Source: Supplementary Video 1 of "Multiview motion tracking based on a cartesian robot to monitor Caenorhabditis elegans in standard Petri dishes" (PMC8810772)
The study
The authors build a robot that images C. elegans at two resolutions in 55 mm Petri dishes, to quantify movement of individual worms and compare strains. A low-resolution macrocamera, fixed relative to the plate, views the whole dish; two high-resolution microcameras on a head view a small region.

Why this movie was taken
It demonstrates the tracking procedure. Worms are on NGM agar, usually about 30 per plate; the study's experiments focus on young adults, but strain and age are not stated for this movie. Images are transmitted light from a display, with no fluorescent marker. The large left view is the macroimage; the inset at upper right, when present, is a microimage. Text labels give the robot's state. The bright soft-edged disc is extra light for the microcameras, centred on the target position. A laser, when on, marks where the head points and can appear as two spots, small and large. In the study, macroimages are taken at 1 fps and microimages at 2 fps for 30 s per worm; playback speed is not stated. No scale bar or clock in the frames supplied.

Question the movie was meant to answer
How does the system handle individual worms across the two views, and how do worms and field of view change over time?

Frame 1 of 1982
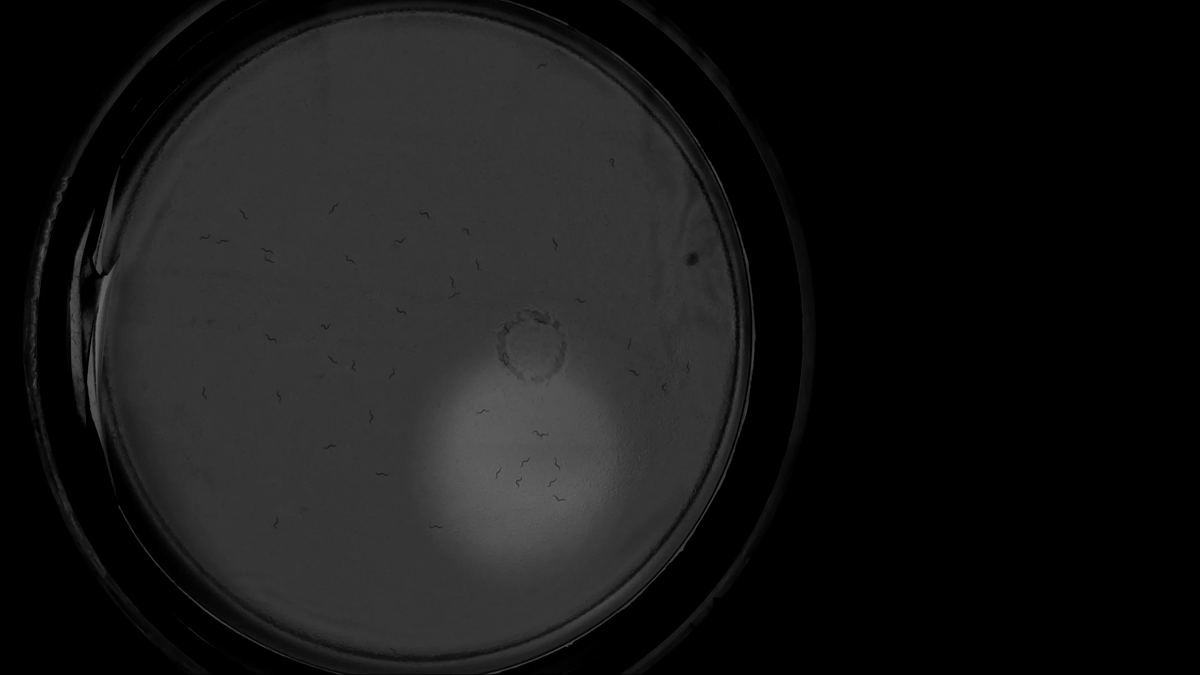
The system is a population of C. elegans crawling on agar, each worm an independent behaving animal. A worm lies on its side and moves by bending: motor neurons contract the body-wall muscles on one side while the opposite side relaxes, and the bend travels along a body kept stiff by internal pressure and cuticle. Forward waves usually start at the head, and interneurons switch the animal into reversals and turns. Food, touch and other sensory cues bias these choices, so path and speed report on neural and muscular function.

The experiment asks whether one worm can be followed through this freely chosen movement, with the whole-plate view giving its path and the close view its posture.

At the start, roughly 40 worms are scattered over much of the plate, visible only because their bodies darken the transmitted light. Many are shallowly curved or kinked, as expected of crawling animals, but one frame cannot show who is moving or in which direction. About nine lie in the extra light, two of them probably crossed or touching in a three-armed figure; with no earlier frame, their grouping cannot be read as attraction to it. Worms do not crowd the ring-shaped mark nearby, whose nature is unclear. No close view or laser spot is present, so no individual is visibly being tracked yet.

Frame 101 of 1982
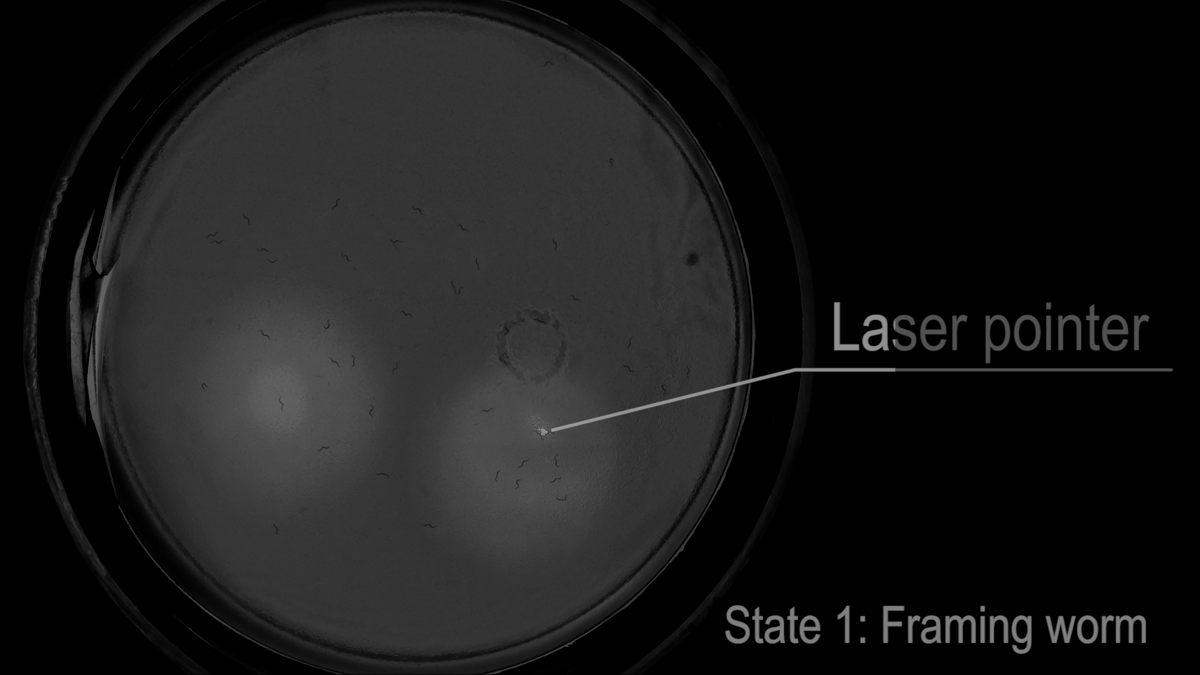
The worms are crawling independently: most shift by a fraction of a body length, typically about a third, in differing directions, and change curvature on the way, while a few, such as the one high on the side near the dark spot, barely move. This fits body waves gaining traction on the agar, with each animal's own circuits setting whether it advances, reverses or pauses; heads cannot be told from tails here, so forward runs and reversals look alike. Two neighbours near the middle of the plate come together in a V, which may be contact or chance crossing. Scaled to the 55 mm dish, the bodies are roughly 1 mm long, consistent with adults.

One worm on the opposite side is now selected, with extra light appearing around it. It advances about half a body length in a steady direction, somewhat more than most, and neither it nor its neighbours make an abrupt dash, so no strong light avoidance shows. The laser comes on far from it, within the earlier light and right over the two worms that were already touching; glare hides part of them, but they do not dart apart. The head has not reached its target and no posture data exist yet.

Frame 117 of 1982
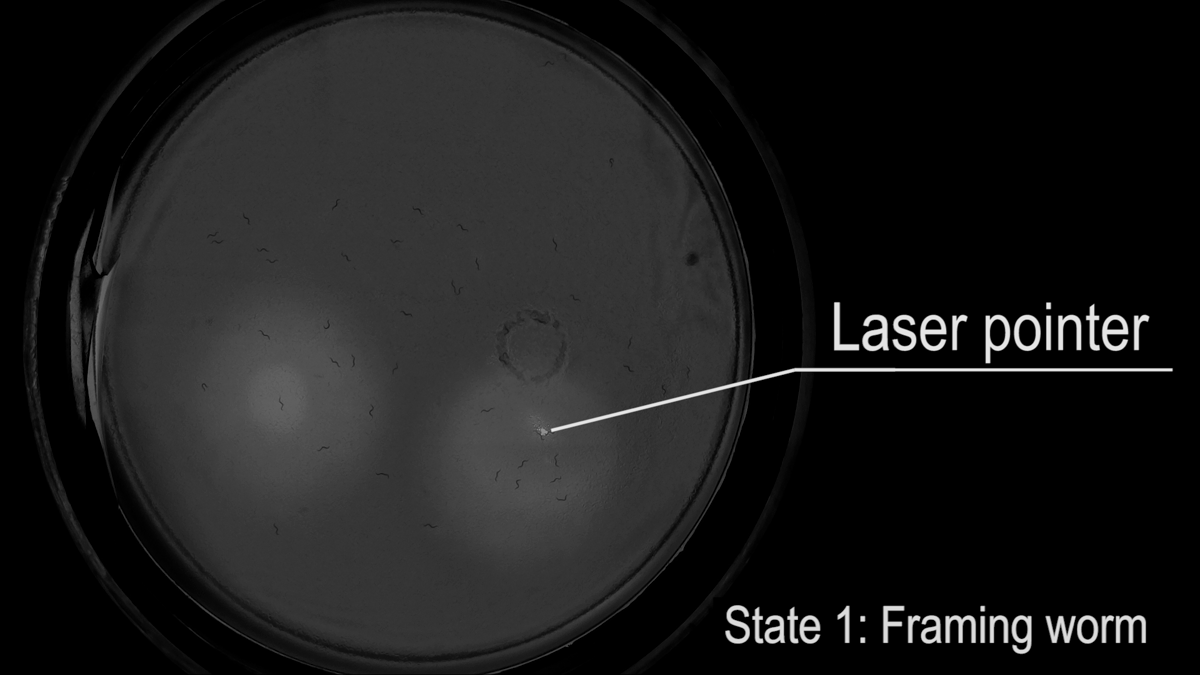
No worm visibly moves or bends over this interval: the selected animal, its neighbours in the extra light and worms far from it all keep the same positions and curvature. A whole population of independently crawling animals would not be expected to pause in unison and hold every bend, so this is probably one macroimage held on screen while the labels brighten, rather than quiescence or freezing in response to light. Little or no biological time may have passed.

This also weakens the earlier remark on light avoidance. In other work, C. elegans senses light mainly at short wavelengths through the receptor LITE-1 and reverses or speeds up within seconds, but here the duration of exposure is unknown, so a response can be neither shown nor excluded. The laser still lies away from the selected worm, leaving its posture unresolved.

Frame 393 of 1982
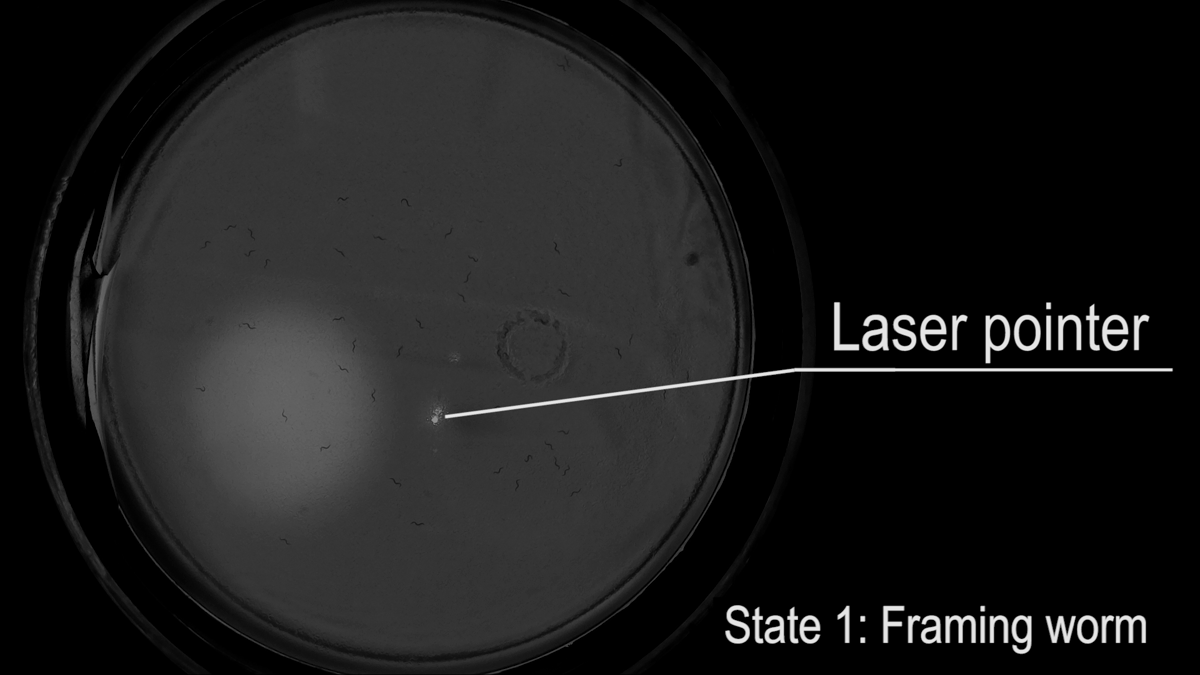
The worms are crawling again, so the earlier stillness was probably a held image. Most animals shift by about one body length, up to about 1.5, gradually and in different directions, and their bends change shape as they go. This is what alternating contraction of dorsal and ventral body-wall muscle would produce. If the plate view refreshes once per second, as in the study, this takes about ten seconds, or roughly 0.1 mm per second, an ordinary crawling pace.

The selected worm advances about one body length in all, but not steadily. While the light builds it almost stops, holding nearly the same bends for a few seconds, then crawls on. The neighbour in the same light freezes its posture over much the same period, then backs up about a third of a body length without folding, probably a reversal. The two pauses could be a mild reaction to light, but two other worms in the light keep crawling, so coincidence or dwelling is as likely. Dwelling worms elsewhere keep a low speed and switch often between forward and backward movement (PMC2762077).

The light also leaves the group below the ring, yet most of those worms stay loosely clustered. The two touching worms under the laser slide apart at an ordinary pace as the spot moves off, completing a crossing that began before it. The laser approaches the target but has not reached it.

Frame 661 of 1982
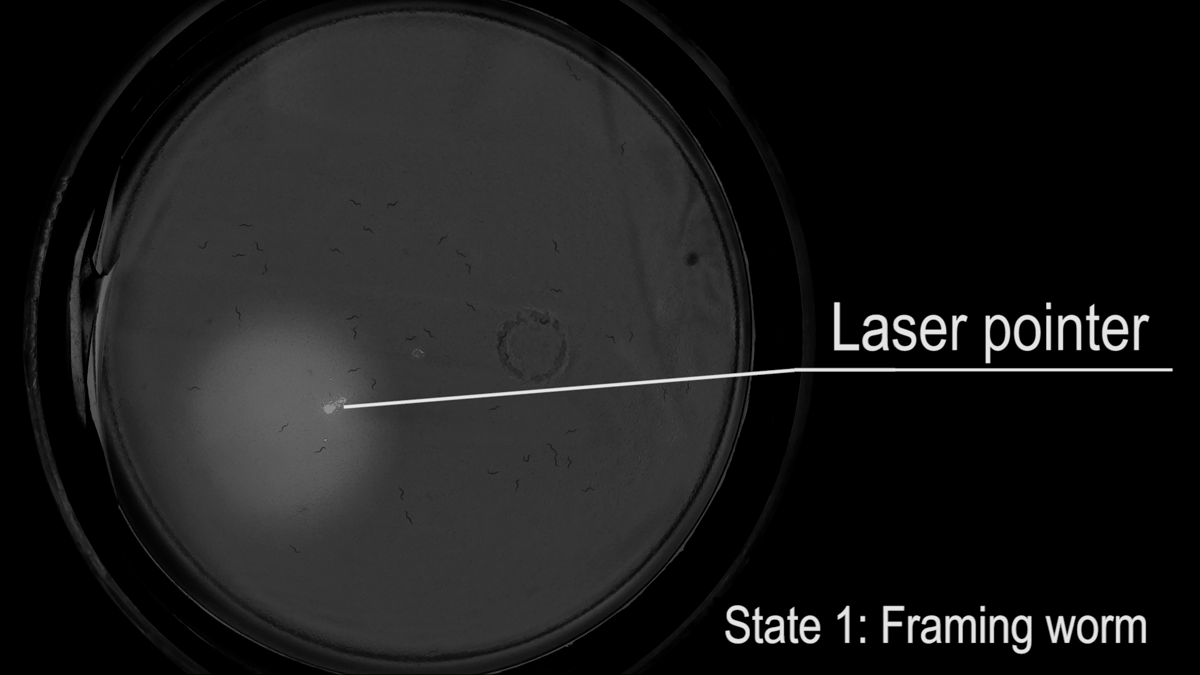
The worms keep crawling independently, and many travel about one body length, much as before, so the population shows no overall speeding up or slowing. The selected worm also covers about one body length without stopping, and around the middle of the interval its path bends by roughly 50 degrees toward the rim side while its body axis swings to a different slant. It is therefore steering, since unequal dorsal and ventral bending can redirect the path while the body wave keeps going, and a passing wave alone would not redirect the track. Its neighbour ends near where it began, but it does move: it crawls more than half a body length one way, then backs up about a third without folding. Short runs with reversals fit dwelling. This reversal comes as the smaller laser spot passes within about a body length, but a similar one occurred earlier with the laser far away.

In the cluster below the ring, one worm curls into a U and stays nearly in place. This deep bend could belong to a sharp turn, which in other work often follows a reversal, but no exit in a new direction is seen. Two cluster members come end to end and stay in contact.

As the laser enters the lit area, the nearest worm drifts about a body length away. It was already moving before the spot came close and shows no abrupt escape, so a laser response is not supported. The laser remains short of the selected worm.

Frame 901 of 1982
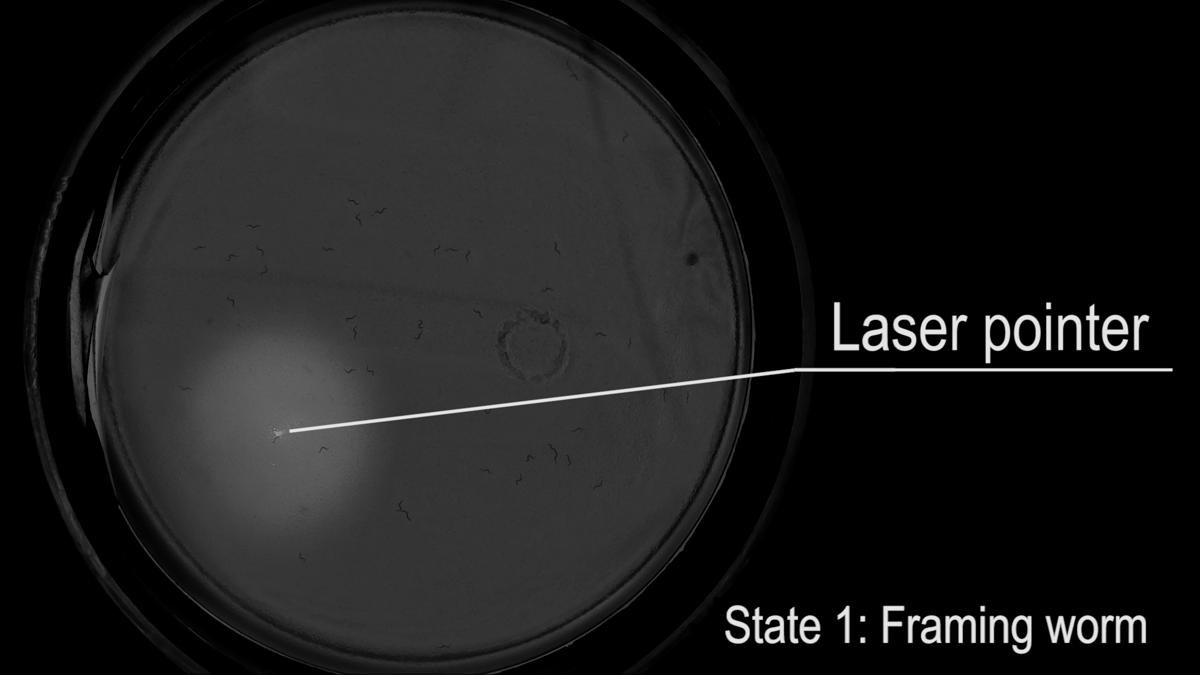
The population keeps up its independent crawling at an unchanged moment-to-moment pace, although net travel is smaller, often only half a body length, so paths probably double back more. The selected worm keeps crawling steadily rim-ward by about one body length, with the light still around it. The laser closes the gap mainly because the head travels several times farther. The spot now lies beside the worm, which makes no obvious dash away; a brief reversal could be missed, and no close view yet shows its body wave. Its neighbour edges one way, then starts backing up the other way with no fold in its body, so it is probably reversing again.

Elsewhere, two pairs of worms come together: one pair between the light and the ring, the other below the light, where the bodies end up touching or overlapping. The end-to-end pair in the cluster below the ring also stays in contact. In other work, touch receptor neurons and nose sensory neurons can trigger reversal on contact, but none of these pairs has clearly separated. Scattered meetings look more like chance crossings than aggregation, though strain and sex are unknown.

The curled worm in the cluster opens from its U but stays strongly bent without leaving, so a quick reorienting turn now seems less likely than local bending or dwelling.

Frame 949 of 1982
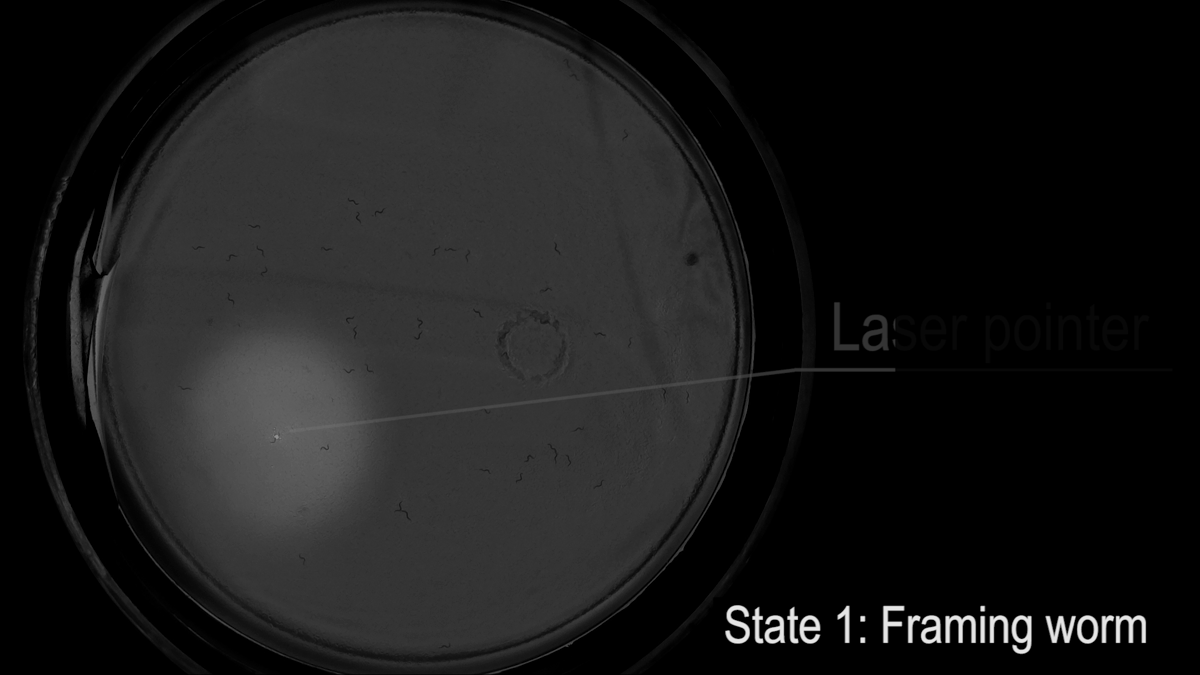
The worms continue crawling at about the same pace. Most move only about a tenth of a body length or less, because the plate view advances by just one step here, about a second at the study's rate; the step is similar in size to earlier ones, so the population has probably not slowed. Small changes in bending go with these shifts, as expected from part of a body wave.

The laser spot has now moved the last short distance onto or right beside the selected worm, near the centre of the light. The worm has not dashed away, but glare hides much of its outline, so a pause, small reversal or head withdrawal cannot be excluded. Its neighbour continues the backward slide it had begun, while its bends deepen, so the reversal is still under way.

The two worms below the light still touch or overlap. Contact has therefore produced no visible separation, though too little time has probably passed to call this aggregation or mating. With no close view yet, the selected worm's posture remains unresolved.

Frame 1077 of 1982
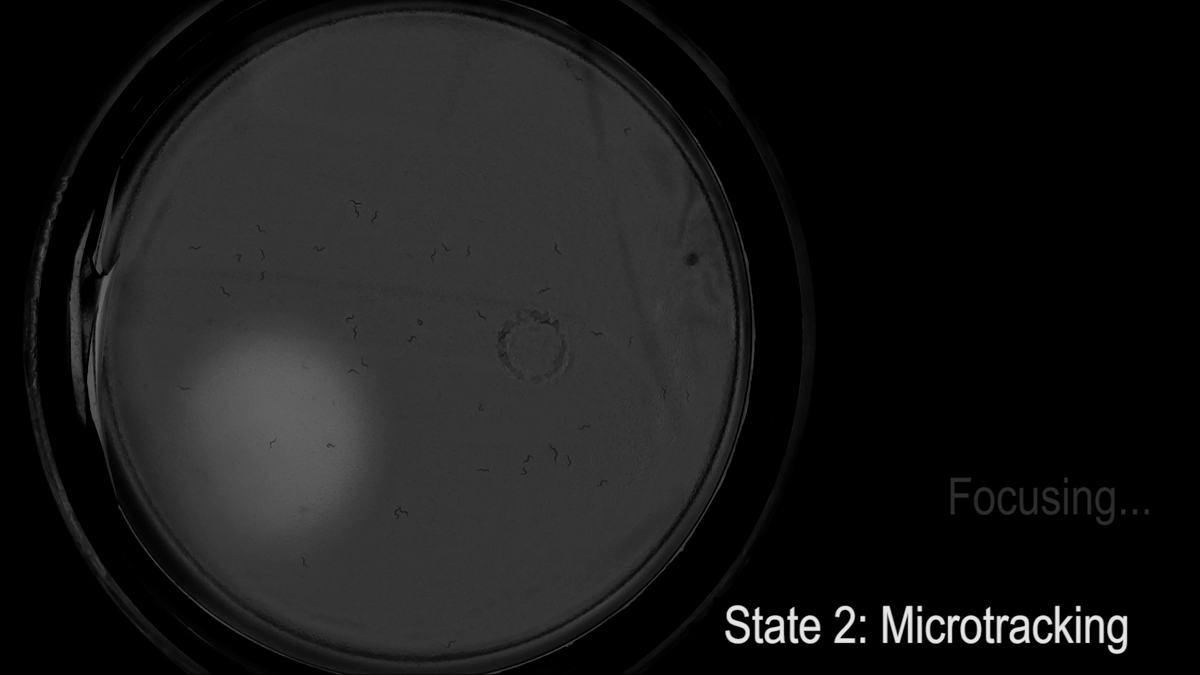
Three worms now bend into tight curls while most others keep crawling about a third of a body length with changing bends. One belongs to the pair between the light and the ring-shaped mark: it deepens from an S into a tiny closed loop, so head and tail probably meet. Another, nearer the cluster, curls into a hook. The third is the lit neighbour of the selected worm: it ends a backward slide of about one body length and then folds into a nearly closed S. In other work, a reversal is often followed by such an omega turn, which sends the animal off in a new direction, so the neighbour is probably making this sequence; exit directions would test it, and coiling in place remains possible for the others. The three curls are far apart, so no shared trigger is shown.

With the laser off, the selected worm's outline returns as a shallow S, as a body wave would give. It has gone about half a body length farther rim-ward, at the same pace as before the spot reached it. This argues against a sustained escape or arrest, though not a brief reversal.

The two worms below the light remain together while their bends change, so contact lasts without immobility. The robot is focusing, but no close view exists yet.

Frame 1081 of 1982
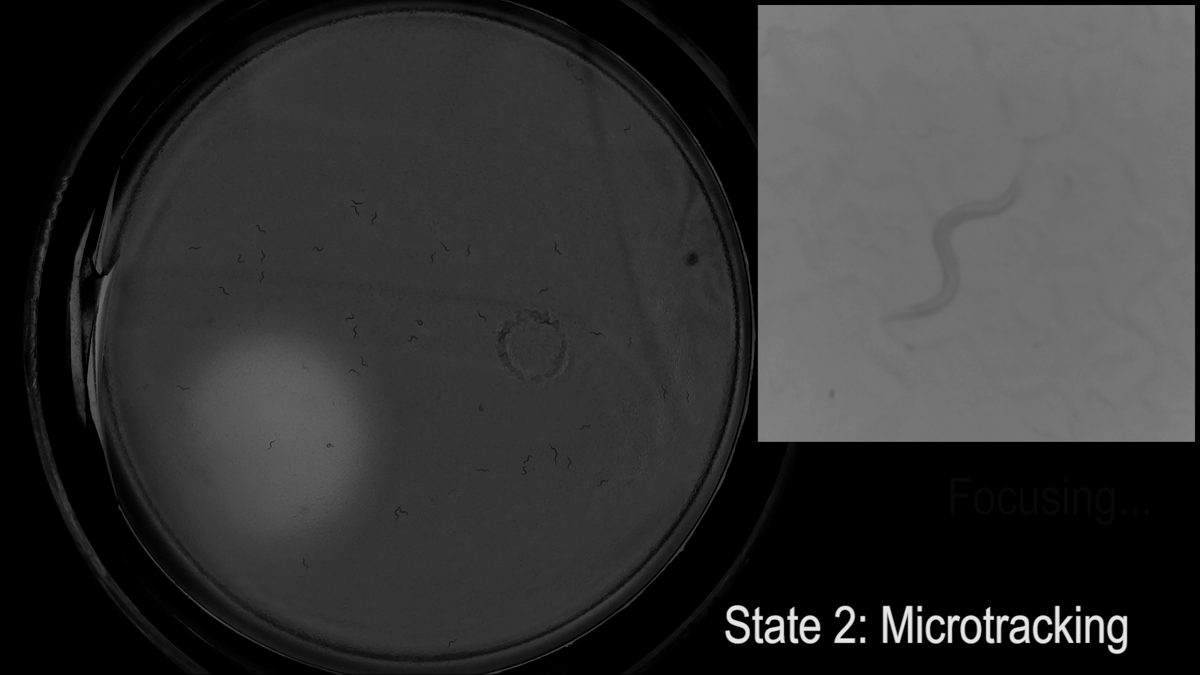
The selected worm's posture is now resolved: it carries alternating bends from end to end, the body shape of a crawling wave. Dorsal muscle is presumably shortened in some segments and ventral muscle in others, with inhibitory motor neurons relaxing the opposite side. The smooth curves, with no deep fold, argue against an omega turn or coil at this moment. One close view cannot show whether the wave is travelling. Both ends narrow, so shape alone does not separate head from tail. The end nearer the plate rim is paler over its first stretch, possibly the pharynx ahead of the darker gut, and it points the way the worm has been travelling on the plate, so it is possibly the head. The vulva is not clear enough to settle the sex.

Faint winding lines mark the surrounding surface, and some continue from the worm's ends. They are probably grooves or tracks left by crawling.

Across the plate, worms shift only slightly, so little time has passed. The looped worm stays closed and the touching pair stays together, leaving both interpretations untested.

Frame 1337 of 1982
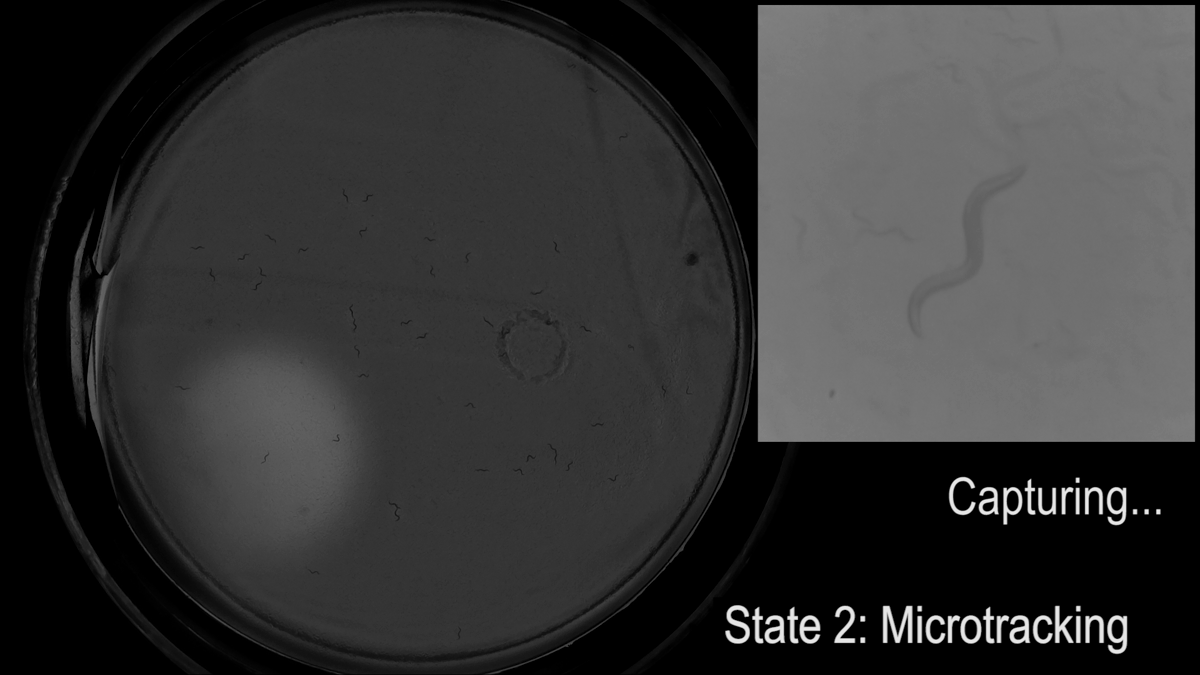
The selected worm is now crawling, with its body wave visible in action. Over successive postures, bends move from the end nearer the plate rim toward the opposite end, while tracks in the agar slide past the same way. The body therefore advances rim-end first, a little over one body length on the plate, and stays centred because the head follows it. If the views refresh as in the study, one wave cycle takes about three to four seconds and the worm covers about 0.15 body length per second. Motor neurons probably drive dorsal and ventral muscle in alternation, passed along segment to segment, partly by stretch feedback in other work. So long a run in one direction, with a pale front end that is probably the pharynx, makes forward crawling much more likely than a reversal. No deep turn is seen.

The looped worm opens within a few seconds and shifts, and the curled worm near the cluster reopens too, favouring transient deep bends, perhaps omega turns, over lasting coiling. The neighbour in the light uncurls, creeps most of a body length, then curls again and ends in a hook, so it is still reorienting rather than running. The touching pair remains together.

